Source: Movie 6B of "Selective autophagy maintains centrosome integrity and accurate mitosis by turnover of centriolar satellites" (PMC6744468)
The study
The authors deplete proteins needed for autophagy, such as ULK1 or ATG7, from cultured human U2OS osteosarcoma cells with siRNA, and ask whether this affects centrosomes, mitosis and the cells that come out of it.

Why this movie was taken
It is part of a set of long live recordings used to follow cells through mitosis and for hours afterwards. The cells stably express histone H2B-GFP (green, marks chromatin) and mRFP-α-tubulin; to limit light damage, only GFP and transmitted light (DIC, grey) were recorded, so microtubules are not shown. The single panel overlays the two channels. The label siATG7 means the cells were treated with siRNA against ATG7. The printed clock runs from -5 to 505 min, apparently about 5 min per frame, and should count from nuclear-envelope breakdown, as in the matching figure. The scale bar is probably 10 µm, as in that figure; the movie itself does not state it.

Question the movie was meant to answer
How do the chromatin and overall shape of an ATG7-depleted cell behave during mitosis and in the hours that follow?

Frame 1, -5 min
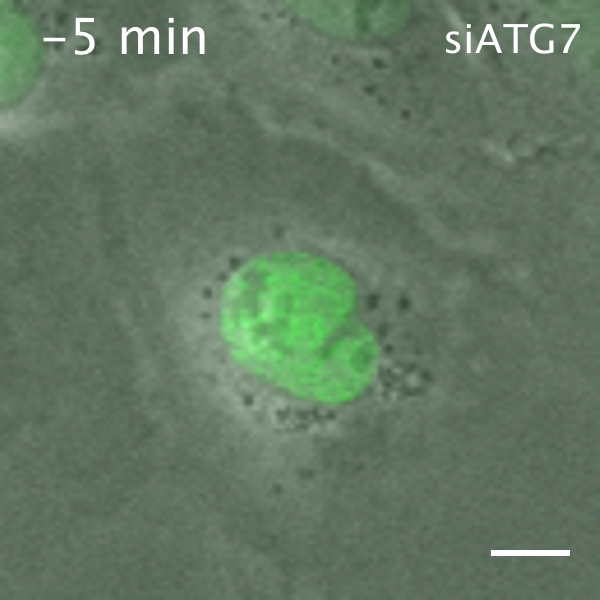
This is a U2OS cell about to enter mitosis. Normally it would condense its replicated chromosomes, break down the nuclear envelope, round up, and have two centrosomes build a bipolar spindle that splits the chromatids into two equal sets. Each daughter would then re-form one nucleus and spread again. ATG7 is the E1-like enzyme that drives ATG12–ATG5 conjugation and LC3 lipidation, so its depletion should impair autophagosome formation and the turnover of proteins and organelles. The experiment asks whether a cell short of this clearance can still divide accurately and leave normal progeny. Centrosomes and spindle are not shown, so their behaviour must be inferred from chromatin and cell shape.

The nuclear boundary still looks intact: H2B-GFP is confined within a sharp edge. The chromatin is mottled, with dim patches that are probably nucleoli, and no separate chromosomes are resolved; by the clock this is late prophase, with condensation still modest. The cell remains flat and spread, so rounding has not begun. Its nucleus is already deeply notched, nearly two-lobed, which may reflect an earlier faulty division or just the irregularity common in this cancer line. Granules crowd around it, probably lysosomes or lipid droplets; DIC cannot identify them or show whether autophagy is blocked.

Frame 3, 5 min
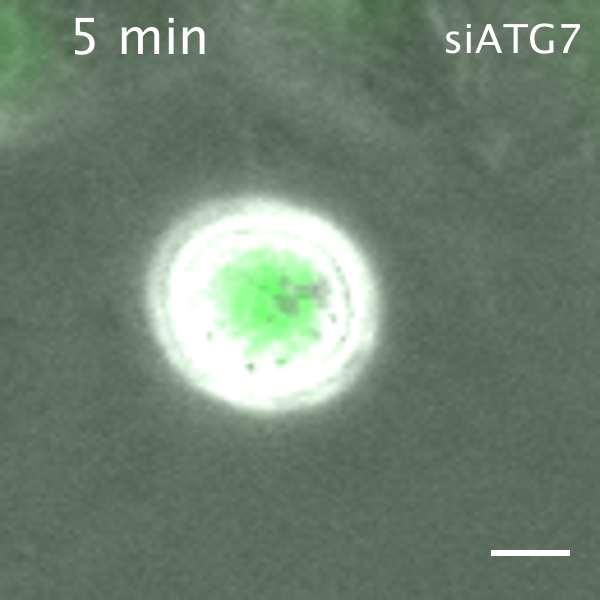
The cell has crossed into prometaphase: its nuclear envelope has broken down and it has rounded up, all within about 10 min. Its refractile body saturates the overlay, so the ragged mass seen here shows only part of the chromatin. H2B-GFP recorded alone for this same cell (Movie 6A) resolves thick, condensed chromosomes in a broken ring about 15 µm across, open on one side. The study's control cell (Movie 4A) also has a ring at 5 min, so this looks like a normal early step, probably chromosomes spread around the forming spindle. The notch cannot be followed through breakdown, because at 0 min one lobe of the nucleus lies out of focus.

The flat cell has drawn in its margins and become a nearly spherical, strongly refracting body. In other mitotic cells, Cdk1-driven loss of adhesions, RhoA–myosin tension in the cortex and osmotic pressure produce this shape, making room for the spindle. ATG7 depletion has therefore not blocked mitotic entry or rounding here. No metaphase plate has formed, which is normal this early, and spindle polarity cannot yet be judged.

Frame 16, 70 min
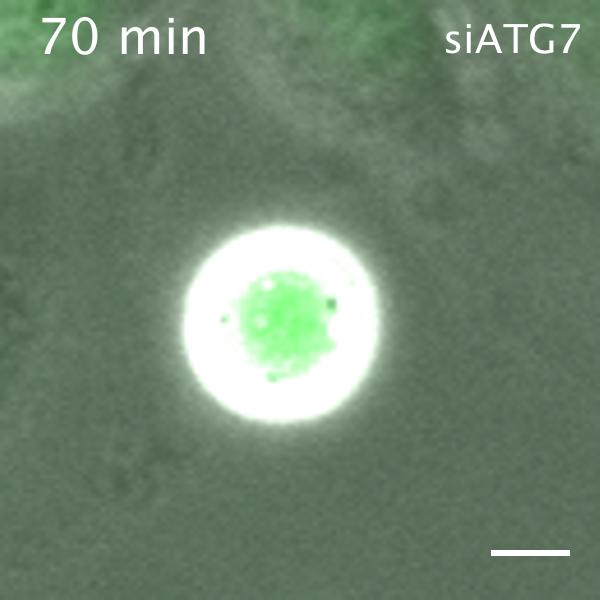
The cell remains in mitosis 70 min after envelope breakdown, with no anaphase separation and no furrow. It is not yet clearly late, since the study's control cell (Movie 4A) enters anaphase only at 90 min; but that control had a narrow plate seen edge-on by about 55 min, and this cell shows none. Rounding finished by about 35 min, as the slightly oval body tightened into a smaller, smooth sphere, and it has hardly changed since. That steadiness implies that Cdk1–cyclin B activity and cortical tension remain high, and argues against mitotic exit or death so far.

The small projections and specks at the edge of the mass are not stray chromosomes. H2B-GFP recorded alone (Movie 6A) fills a nearly round area of about 15 by 14 µm, roughly twice what shows through the glare, and the specks lie inside it; they are probably granules. Distinct chromosomes are scattered through this area. They may not have congressed, in which case unattached kinetochores would keep the spindle checkpoint blocking APC/C-Cdc20. A metaphase plate seen face-on would also look like a disc of this size, so failed alignment is not proven. Spindle polarity cannot be judged.

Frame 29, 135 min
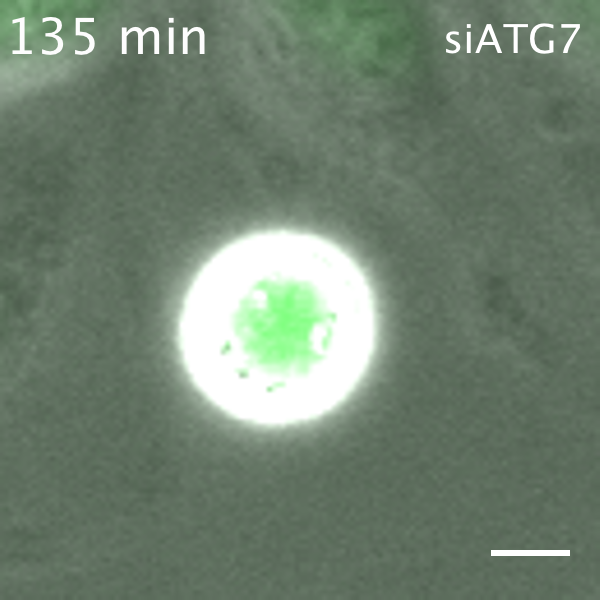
The cell is still arrested in mitosis. At 135 min after envelope breakdown it remains a smooth sphere of almost unchanged size, and its chromatin shows no separation into sets, cleavage furrow or respreading. The study's control cell (Movie 4A) entered anaphase at 90 min, so the delay now looks real, although that is one cell. It is probably sustained by the spindle checkpoint: a few improperly attached kinetochores can keep APC/C-Cdc20 inhibited and cyclin B and securin stable. The round shape and absence of blebbing argue against slippage or apoptosis so far.

H2B-GFP recorded alone (Movie 6A) keeps the same outline, about 15 by 14 µm, but its contents are not static. A dense band crosses the mass at about 110 min, and from about 115 min a bright clump sits on one flank. Chromosomes are therefore being moved, so some microtubule or motor force probably acts on them, though turning of the whole mass could contribute. They never settle into a narrow plate seen edge-on. The small specks shifting along one side of the overlay lie within the chromatin area and are probably granules seen through the glare. Extra spindle poles remain a guess.

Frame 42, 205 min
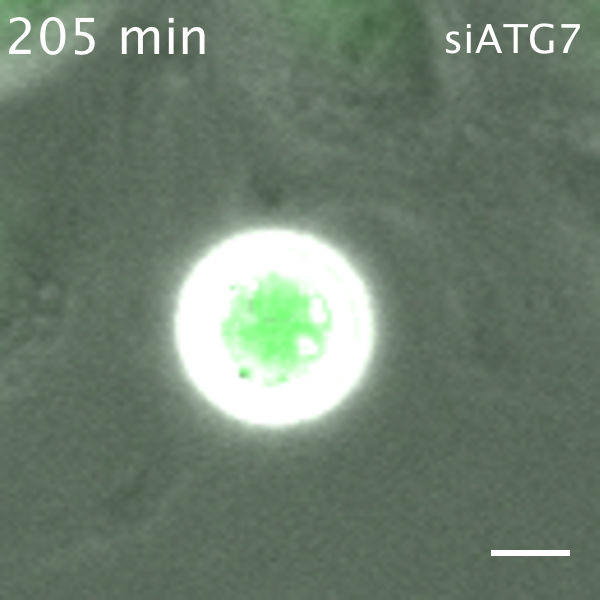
The cell is still held in mitosis, now nearly three and a half hours after envelope breakdown. It has neither divided nor begun to exit: the body remains a smooth sphere of almost the same size, with no anaphase separation or furrow. H2B-GFP recorded alone (Movie 6A) still fills a rounded area of about 15 by 14 µm. The bright clump on one flank persists until about 165 min; afterwards condensed chromosomes are spread more evenly. This could be chromosomes scattered on a faulty spindle or a plate lying face-on. Full attachment should normally silence the checkpoint long before now, so some kinetochores are probably still unattached or losing their attachments, although a block downstream of the checkpoint is also possible.

The pale gaps and specks in the overlay are not chromosome movements: H2B-GFP is continuous where the gaps appear, so they come from granules and saturated transmitted light. In other arrested cells, cyclin B slowly falls while death signals build, and whichever threshold is crossed first decides the outcome (PMC4868679). Slippage, apoptosis or a late division all remain possible; none has visibly begun.

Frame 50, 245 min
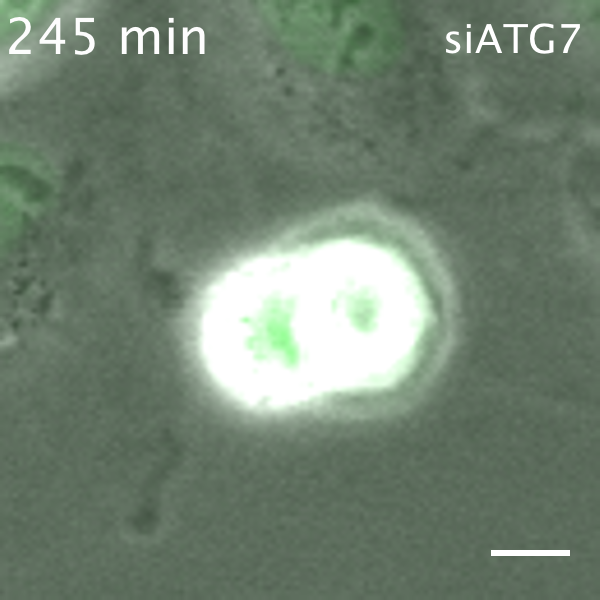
The cell has finally left its long mitotic arrest and is dividing, about four hours after envelope breakdown. H2B-GFP recorded alone (Movie 6A) shows the chromatin lengthening from about 15 µm to 16.5 µm by 230 min and to 18.5 µm at 240 min, when it blurs into an oval pointing along the coming division axis. This is probably the start of anaphase; in the overlay, glare makes the mass look more compact instead. Five minutes later the chromatin lies in two sets, one in each lobe of an elongated cell with a shallow waist. Such abrupt separation suggests that APC/C became active, freeing separase to cut cohesin, while falling Cdk1 activity let RhoA and myosin build a furrow. Simple slippage usually leaves the chromosomes together, so it now looks less likely.

One set is in focus and the other strongly blurred, so the division axis is tilted and one daughter lies at a different height. That would fit a plate that had been lying nearly face-on, though it does not prove one. The apparent inequality of the two masses is therefore a focus and glare effect. The thin rim around the blurred lobe is probably its out-of-focus edge; no third chromatin mass is visible.

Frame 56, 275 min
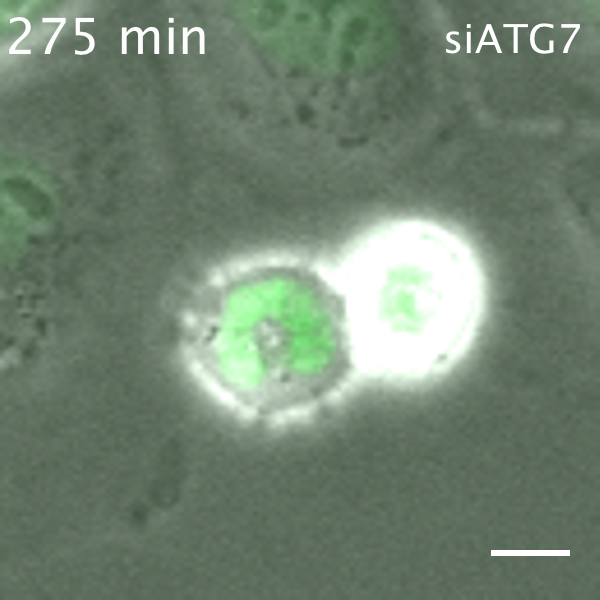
The cell is completing its late division and leaving mitosis, but the two daughters recover unevenly. The furrow deepens over this interval, leaving two distinct bodies still pressed together; abscission cannot be judged. One daughter begins to flatten by about 250–255 min, as adhesions probably re-form and cortical tension drops, while its sister stays round and refractile.

The flattening daughter's H2B-GFP forms a horseshoe around a chromatin-poor centre from 250 min, then broadens into smooth lobes, consistent with decondensation and nuclear envelope reassembly as Cdk1 activity falls. This shape is not by itself a defect: one daughter of the study's control cell (Movie 4A) also passes through a curved stage and closes around a small hole, as expected when chromosomes bend around a spindle pole. It therefore says little about multipolarity.

The sister's chromatin is out of focus at first and sharpens by about 270–275 min, as this daughter comes down into the same plane; its pale rim disappears over the same time, so it was a defocused edge. H2B-GFP alone (Movie 6A) then shows nearly equal total signal in the two nuclei, so the sister did not receive much less chromatin. A small bud already projects from the sister's nucleus.

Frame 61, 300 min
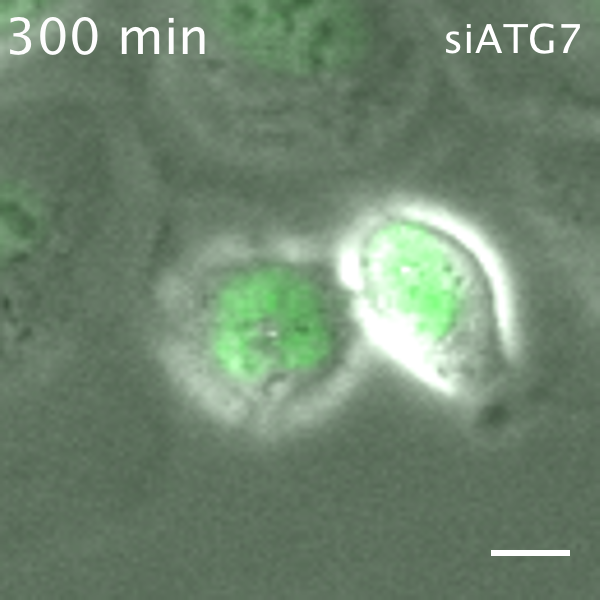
The second daughter has now begun to leave its rounded state, about 30 min behind its sister. It is still a refractile sphere at 280 min, but from 285 min it flattens along its far side and draws into a teardrop pointing away from the sister. New adhesions probably form at that tip while cortical tension relaxes. The two cells still touch, so abscission cannot be judged.

As glare clears, this daughter's H2B-GFP emerges as a large oval mass. H2B-GFP recorded alone (Movie 6A) shows that it covers less area than its sister (about 135 against 165 µm²) but carries the same total signal within about 5%. The division was therefore nearly even in bulk, and this nucleus is simply more compact. Loss or gain of one or two chromosomes would not be detected. From 290 min the same recording shows two small specks of chromatin between the nuclei, probably chromosomes or fragments that lagged in anaphase.

The first daughter spreads a thinner margin, and its chromatin becomes more mottled, consistent with continued decondensation. Its horseshoe narrows toward a lobed ring around a granular centre. Both daughters have survived so far, despite the long arrest.

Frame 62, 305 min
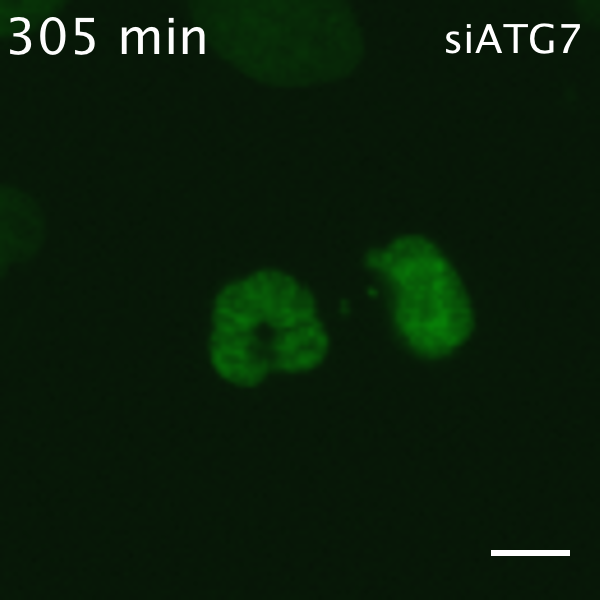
The division has left chromatin behind: H2B-GFP, seen here without transmitted light, shows two small specks, each about 1 µm across, between the daughter nuclei and a bud on the second daughter's nucleus, facing its sister. They are not new events; the H2B-GFP-only recording of this cell (Movie 6A) shows the bud from about 275 min and the specks from 290 min, while glare hid them in the overlay. Their place along the former division axis suggests chromosomes or fragments that lagged or bridged in anaphase and are now forming micronuclei. Merotelic attachments, which extra spindle poles promote, could produce them, but so could other spindle faults. Without the cell outlines, I cannot say which daughter holds each speck.

The first daughter's lobed ring is genuine, with an almost chromatin-free centre opening toward a notch. The second nucleus is bean-shaped rather than the plain oval I described. It is brighter but smaller, and its total signal equals its sister's within a few per cent, so its chromatin is still more compact. Missegregation is thus limited to the small pieces that can be seen, plus any whole-chromosome errors too small to measure. No third large mass appears.

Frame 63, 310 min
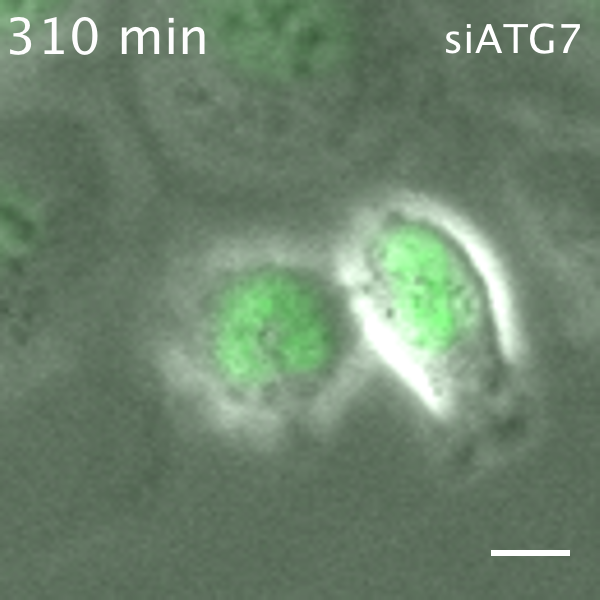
The second daughter is continuing to exit its rounded state, with adhesion and cortical relaxation probably advancing fastest along one axis. With transmitted light restored, its bright refractile edges are confined mainly to two flanks, while a thinner, granular region extends from the tapered end pointing away from the sister. Its cytoplasmic granules are also visible around the nucleus, consistent with a flatter cell. The first daughter is still flatter, so the recovery lag persists.

The cell outlines now help place the stray chromatin. Assuming little movement in 5 min, the nuclear bud and nearer speck fall just inside the second daughter's margin facing its sister; the other speck lies near the contact, so its owner is unclear. Neither speck is visible now because the focus has shifted, blurring the first nucleus too, so their absence does not mean they were lost or reabsorbed.

The first daughter's nucleus keeps its notch and granular, chromatin-poor centre. This centre is probably cytoplasm enclosed or embraced by the nucleus, although a nucleolus is not excluded. Abscission still cannot be judged.

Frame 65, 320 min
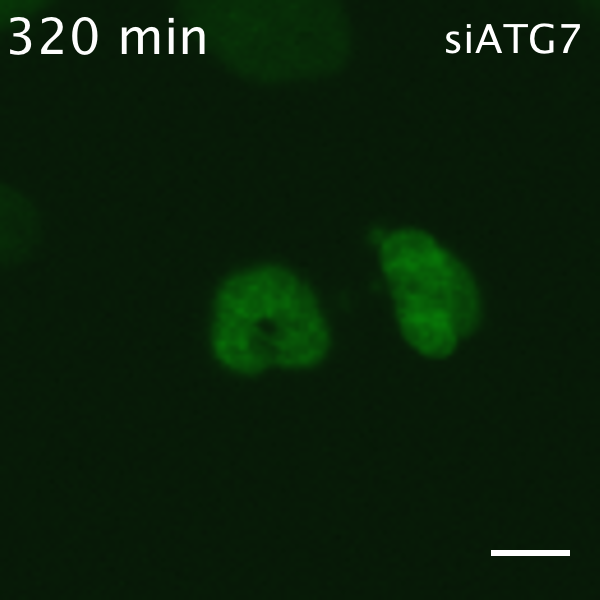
The stray chromatin persists as both daughters move deeper into interphase, so it was not simply drawn back into the main nuclei. H2B-GFP still shows the second nucleus's bud and, faintly, the two specks, 15 min after 305 min. At 315 min one speck appears on each side of the bright contact, so each daughter may have inherited one; overlapping margins leave this tentative. They are probably micronuclei, although no envelope is marked.

The second nucleus now has a dimmer shelf along the flank away from its sister, so it is lobed rather than simply bean-shaped. This shelf could be a thinner or out-of-focus lobe, perhaps from chromosomes enclosed separately.

The first nucleus still surrounds a chromatin-poor hole, but the hole is smaller and its opening has narrowed to a dim groove, so the two arms of the former horseshoe are closing on each other. The study's control cell (Movie 4A) also keeps a small hole in one nucleus after division, so the hole alone need not be a defect.

By 315 min the second daughter has a clearer ruffled margin at its far tip, probably actin-driven spreading; its outline is not shown at 320 min.

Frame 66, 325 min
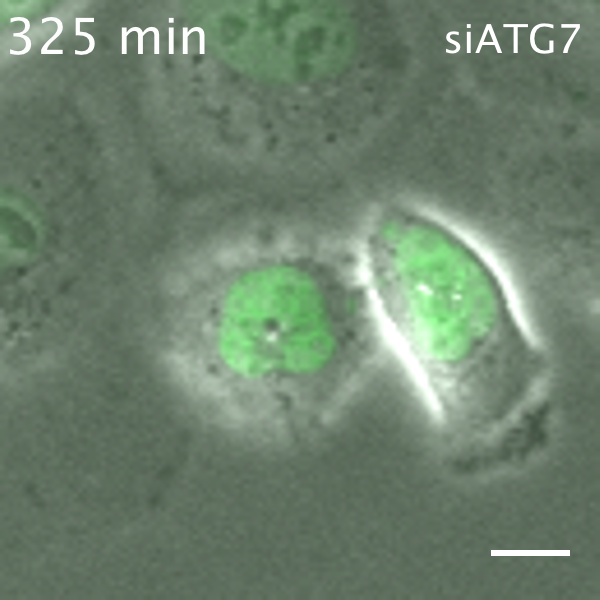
The second daughter is still spreading, and its far tip now carries a broad, flat lamella ending in a curved, ruffled margin, probably pushed out by Arp2/3-driven actin assembly while new adhesions form behind it. Bright refractile edges remain along both flanks, so the cell is still thicker there than its flatter sister, and its recovery remains polarised.

With the cell outlines back, each daughter more convincingly holds stray chromatin. One H2B-GFP speck lies in the first daughter's cytoplasm, between its nucleus and the contact; a fainter one, less certain, sits just inside the second daughter's margin, whose nuclear bud also persists. This fits chromosomes or fragments that lagged near the division plane and were split between the cells.

The first nucleus keeps its hole and notch. Refractile, granule-like contrast within the hole favours enclosed cytoplasm, although a nucleolus is not ruled out. The second nucleus's shelf still forms a separate lobe. Neither daughter shows blebbing or shrinkage suggesting death.

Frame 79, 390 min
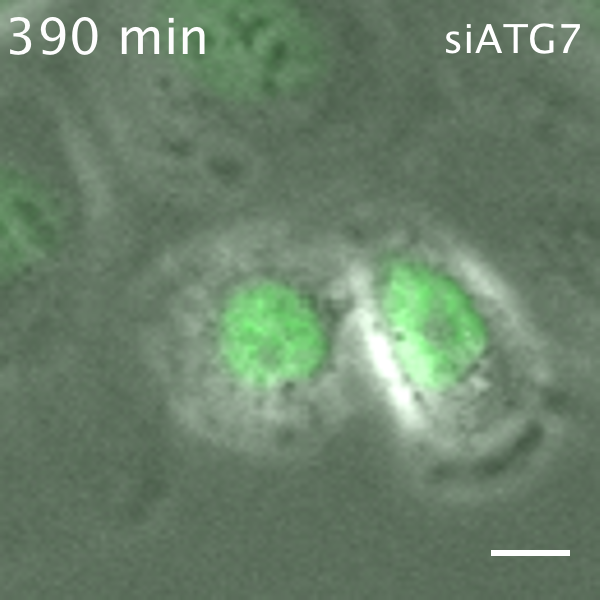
Both daughters are settling into interphase, and the first is remodelling its nucleus. The hole in its H2B-GFP shrinks by about 345 min, the notch grows shallow by 360–380 min, and by 390 min the nucleus is nearly round with several dim patches, probably nucleoli. The nucleus does not grow over this time; its area falls slightly, from about 165 to 155 µm². The lobes therefore probably merged by rounding of the nucleus, squeezing out the enclosed cytoplasm, rather than by swelling. Focus is lost at 365–370 min, but the change is clear on either side.

The second nucleus gains a rounded, chromatin-poor area from about 350 min that persists at 390 min, perhaps a nucleolus assembling as rRNA transcription resumes, or a fold between lobes. The nucleus stays angular. The cell's outer refractile edge fades, indicating further flattening, while its far lamella persists. The edge facing its sister stays bright and thick.

The stray chromatin survives. H2B-GFP recorded alone (Movie 6A) shows a bud and a speck beside each nucleus at 375–385 min; the second daughter's speck has by then come to lie against its nucleus, next to the bud. At 390 min slight blur hides them.

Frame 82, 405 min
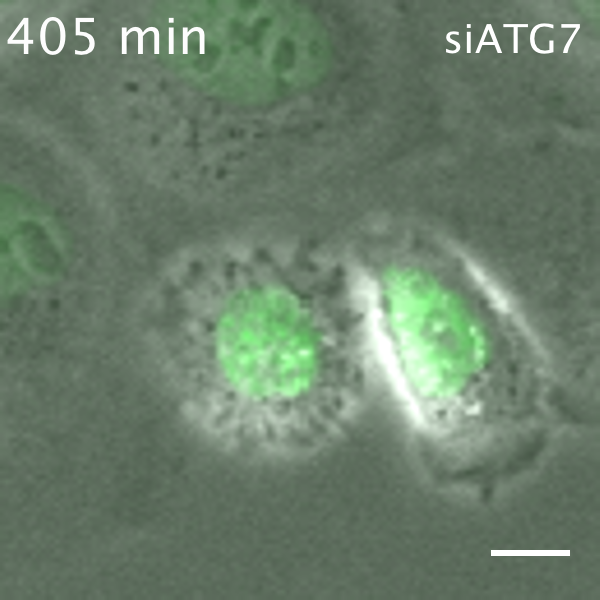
The first daughter's chromatin begins to change at 405 min, while both cells stay flat and neither has rounded up or died. H2B-GFP recorded alone (Movie 6A) shows its fairly even texture turning coarse and patchy between 400 and 405 min, with no such change in the sister's nucleus. Focus can explain little of this difference, so chromatin is probably condensing or regrouping in this cell. The pale, refractile specks over both nuclei in the overlay are something else, probably overlying granules.

The stray chromatin is still present. A small bud remains at the second nucleus's tip, with the daughter's former speck now against its base. The first daughter's speck lies beside its nucleus, facing the sister, at 395–400 min, and seems to touch it by 405 min. The first nucleus also keeps a dim cleft at its lower edge at 400 min, so its lobes may have only partly merged.

The second daughter's far lamella is ruffling: its smooth curved edge becomes irregular, with a small spike by 405 min. Actin turnover probably continues there without clear net advance. The first daughter's coarser cytoplasm may be partly a focus effect, so it cannot be read as autophagic cargo accumulating.

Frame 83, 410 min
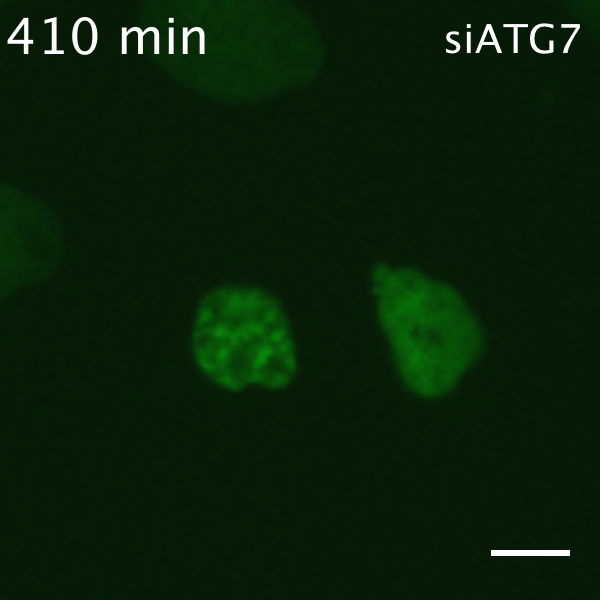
The first daughter's chromatin is still coarse, while both daughters remain in interphase with their nuclei whole. H2B-GFP without transmitted light shows strong strands around dim patches in the first nucleus; the sister's chromatin, in the same focal plane, is smooth. The coarseness is therefore specific to this cell and probably reflects chromatin condensing, perhaps an early sign of stress or death. The dim patches are probably nucleoli or remnants of infoldings. This nucleus has lost its open central hole but keeps a notch. It has shifted about 3 µm away from its sister, beyond the field drift, though without outlines cell movement cannot be separated from nuclear movement.

The second nucleus still carries a small, knobbly bud at the tip facing its sister, more than 100 min after 305 min. It is therefore a lasting nuclear abnormality, probably lagging or bridging chromatin caught as the envelope re-formed. This nucleus has only two small dim spots, perhaps nucleoli, and its separate shelf is no longer distinct, so those lobes have probably merged.

No separate speck is visible. Each had come to lie against its daughter's nucleus, so they are probably now hidden against or over the nuclei; whether they have fused with them cannot be judged.

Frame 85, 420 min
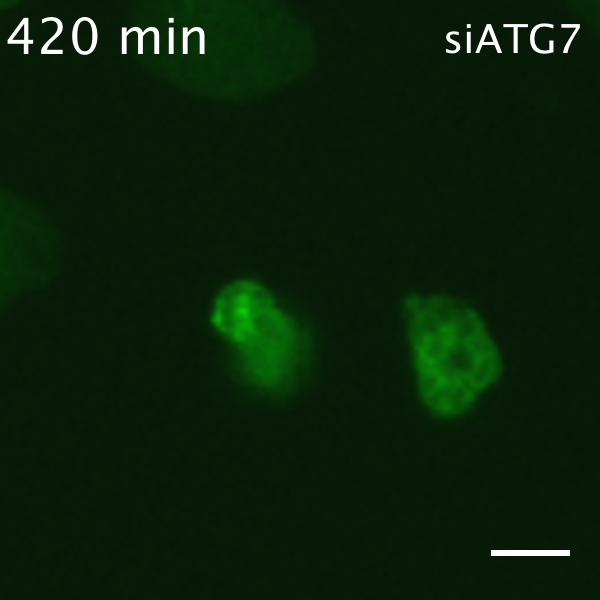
The first daughter's nucleus is collapsing, and the cell is probably starting to die, about three hours after its division. H2B-GFP crumples within five minutes, from a notched disc of about 145 µm² into a folded mass of about 120 µm² with bright ridges. By 420 min it is bent into a small, bright, compact lobe and a blurred one. Since the sister's nucleus stays sharper, the blurred lobe has probably left the focal plane as the cell contracts or rounds. Ragged streaks at 415 min fit rapid movement during the scan. In apoptosis, caspases cleave lamins and activate ROCK1, and the resulting actomyosin force can buckle a nucleus this way. Violent contraction without death remains possible, because blebbing cannot be judged without cell outlines and the chromatin has not fragmented. The coarse chromatin seen since 405 min was probably an early sign.

The second nucleus keeps its bud and remains whole, but by 420 min its own chromatin has turned from smooth to a coarse network. It is probably entering the same process about 15 min behind its sister. It also shifts away from the first's former position, which may be the start of its retraction.

